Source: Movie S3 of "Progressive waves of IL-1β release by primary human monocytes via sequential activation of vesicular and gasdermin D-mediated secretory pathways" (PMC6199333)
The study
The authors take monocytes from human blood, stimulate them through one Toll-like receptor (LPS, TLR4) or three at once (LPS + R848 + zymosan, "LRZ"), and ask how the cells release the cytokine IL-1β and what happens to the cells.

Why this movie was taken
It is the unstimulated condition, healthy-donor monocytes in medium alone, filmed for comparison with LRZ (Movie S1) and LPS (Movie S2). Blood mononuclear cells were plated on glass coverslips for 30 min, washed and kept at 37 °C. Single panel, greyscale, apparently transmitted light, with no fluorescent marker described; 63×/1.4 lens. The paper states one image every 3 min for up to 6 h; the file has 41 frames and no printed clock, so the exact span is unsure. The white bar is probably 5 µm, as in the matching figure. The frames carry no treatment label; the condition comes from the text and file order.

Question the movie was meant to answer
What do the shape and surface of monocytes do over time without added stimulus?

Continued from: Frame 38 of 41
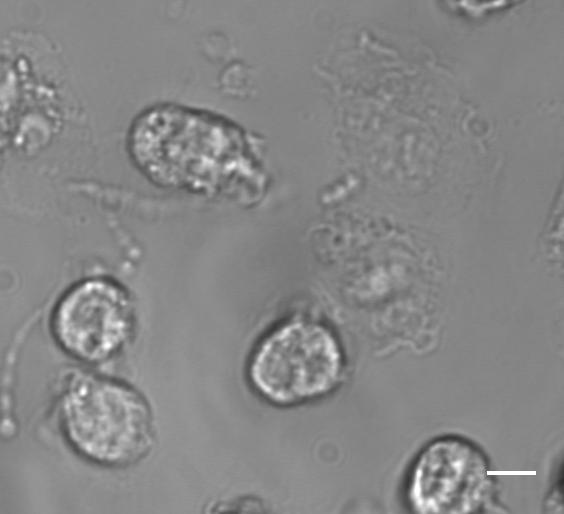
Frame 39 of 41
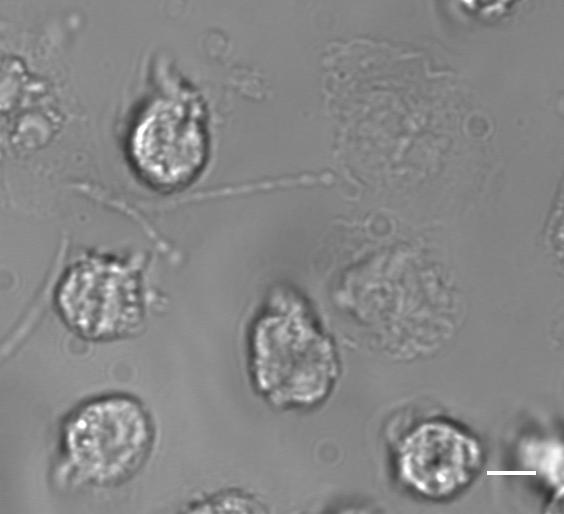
The beaded strings look like active outgrowths, most likely from the upper-left flat cell. One about 20 µm long runs beneath the upper cell to end in a knob at the upper flat cell's margin; it reaches beyond the upper cell's former front, so that cell's withdrawal alone would not have left it. The near ends of the neighbouring strings gather close to the margin of the condensed flat cell, which supports it as the source, though no continuous attachment is resolved. The neighbouring knobbed thread shifts its tip about 4 µm, while the one beside the left cell straightens and moves. In other work, apoptotic monocytes form such strings with beads about 1 µm wide and a larger bead at the tip (PMC4490561), which fits the shape seen here. The strings are still mostly whole, although a few small round bodies now lie beyond the flat cell's upper side.

The upper cell pulls its front back about 6 µm while its rear stays put, then raises a tuft on another side, so its stretch did not become migration. The left cell roughens and separates from the rounding lower-left cell. The central cell extends a new lobe to about 12.5 µm long. The lower flat cell trades its marginal loop for fine folds. No cell visibly bursts.

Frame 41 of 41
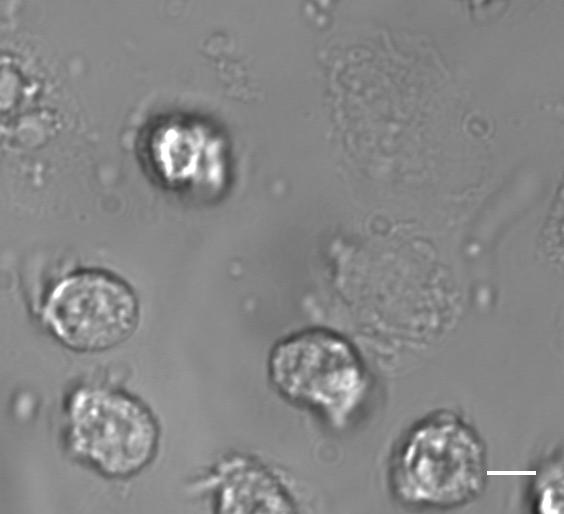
The beaded strings fragment. After one frame the two nearest the upper cell are gone, and separate beads line up in a row about 7 µm long above the left cell, with another row between the flat cells; two round bodies just over 1 µm wide rest against the upper cell. The string on the left cell's outer side is still about 20 µm long and ends in a knob. By the last frame mostly scattered small bodies remain, with another blurred thread beyond the flat cells. In other work, beads shear off such strings to become apoptotic bodies (PMC4490561). The upper-left flat cell is the likeliest source: its granular body stays shrunken and coarse, one compartment remains a crescent-rimmed round body, and new bright specks lie in its faint skirt. Without a death marker, and with breakage falling between frames, apoptosis remains probable rather than shown.

The other monocytes keep cycling. The central cell resorbs its lobe, rounds to about 9 µm and raises a pointed fold opposite. The left cell smooths, and the bottom-edge cell advances about 3.5 µm. Without added ligand, most of these cells stay motile to the end, and none visibly bursts.

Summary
Blood monocytes stay in a cycle of protrusion and recoil. Actin, probably branched by Arp2/3, pushes out veils, folds and lobes, and myosin II probably pulls them back while weak glass adhesion lets cells round up again. At the stated 3 minutes per frame the file covers about 2 hours, though that span is uncertain. From the start, compact cells 8–10 µm across sit among flat cells about 15–18 µm wide. By frame 3 (6 min) veils come and go within one or two frames. The upper cell spreads and reverses repeatedly (frames 15–17, about 42–48 min; 28–29, 81–84 min). The central cell raises and resorbs a large bulge (frames 8–10, 21–27 min), then does so again with a pause and regrowth (33–38, 96–111 min). The five round cells that can be followed end within about 4 µm of where they began. Two flat cells rework their margins in place. The third, at the upper-left edge, stays steady until its body coarsens and condenses (frames 35–36, 102–105 min). Beaded strings then appear beside it and fragment by frames 40–41 (117–120 min), while the neighbours keep ruffling.

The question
The movie answers this for most cells. Without added ligand, monocytes have a restless surface: round cells alternate between smooth, ruffled and lobed forms, two flat cells stay spread and ruffling, and no cell clearly swells or bursts. Frames 1, 15, 29 and 41 show the same mixed states; frames 34–38 show how fully one cell recovers. In the paper's LPS movie (S2), two flat cells bleb all over and shrink into refractile balls that do not respread in view; no cell followed here does that. One flat cell does probably die, by a route that looks like apoptosis rather than bursting. Unstimulated therefore means neither inert nor free of death, since glass contact may itself activate cells. About ten cells, no viability dye and 3-minute gaps limit this. The movie shows no IL-1β.

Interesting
1. Beaded strings up to about 20 µm long appear in frames 36–40 and give way to rows of small bodies by frames 40–41, just as the upper-left flat cell condenses. They resemble the beaded apoptopodia of apoptotic monocytes, which shear into apoptotic bodies (PMC4490561); retraction fibres are the alternative. Moderate confidence in the type and in the source cell, which is cut off by the field's edge. Test with annexin V and a caspase-3/7 reporter: a caspase inhibitor should abolish them, whereas pannexin-1 block should increase them, as the trend in that work suggests.

2. The central cell repeatedly narrows its base while raising a large bulge, often on one flank late on (frames 33–37). This could mark a locally weak cortex or focused actin assembly. Moderate confidence that it is one cell. Test with confocal stacks of membrane and F-actin, and with blebbistatin or CK-666.

3. The main round and flat cells never exchange states, and the only one that seems to die is the flat cell that had been least active, with two compartments steady through about frame 34. Round and flat cells could be different monocyte subsets, adhesion states or cell types, and that flat cell may already have been unwell. High confidence in the persistence, low in the cause. Test with CD14/CD16 staining after filming, plus dextran and an impermeant DNA dye.

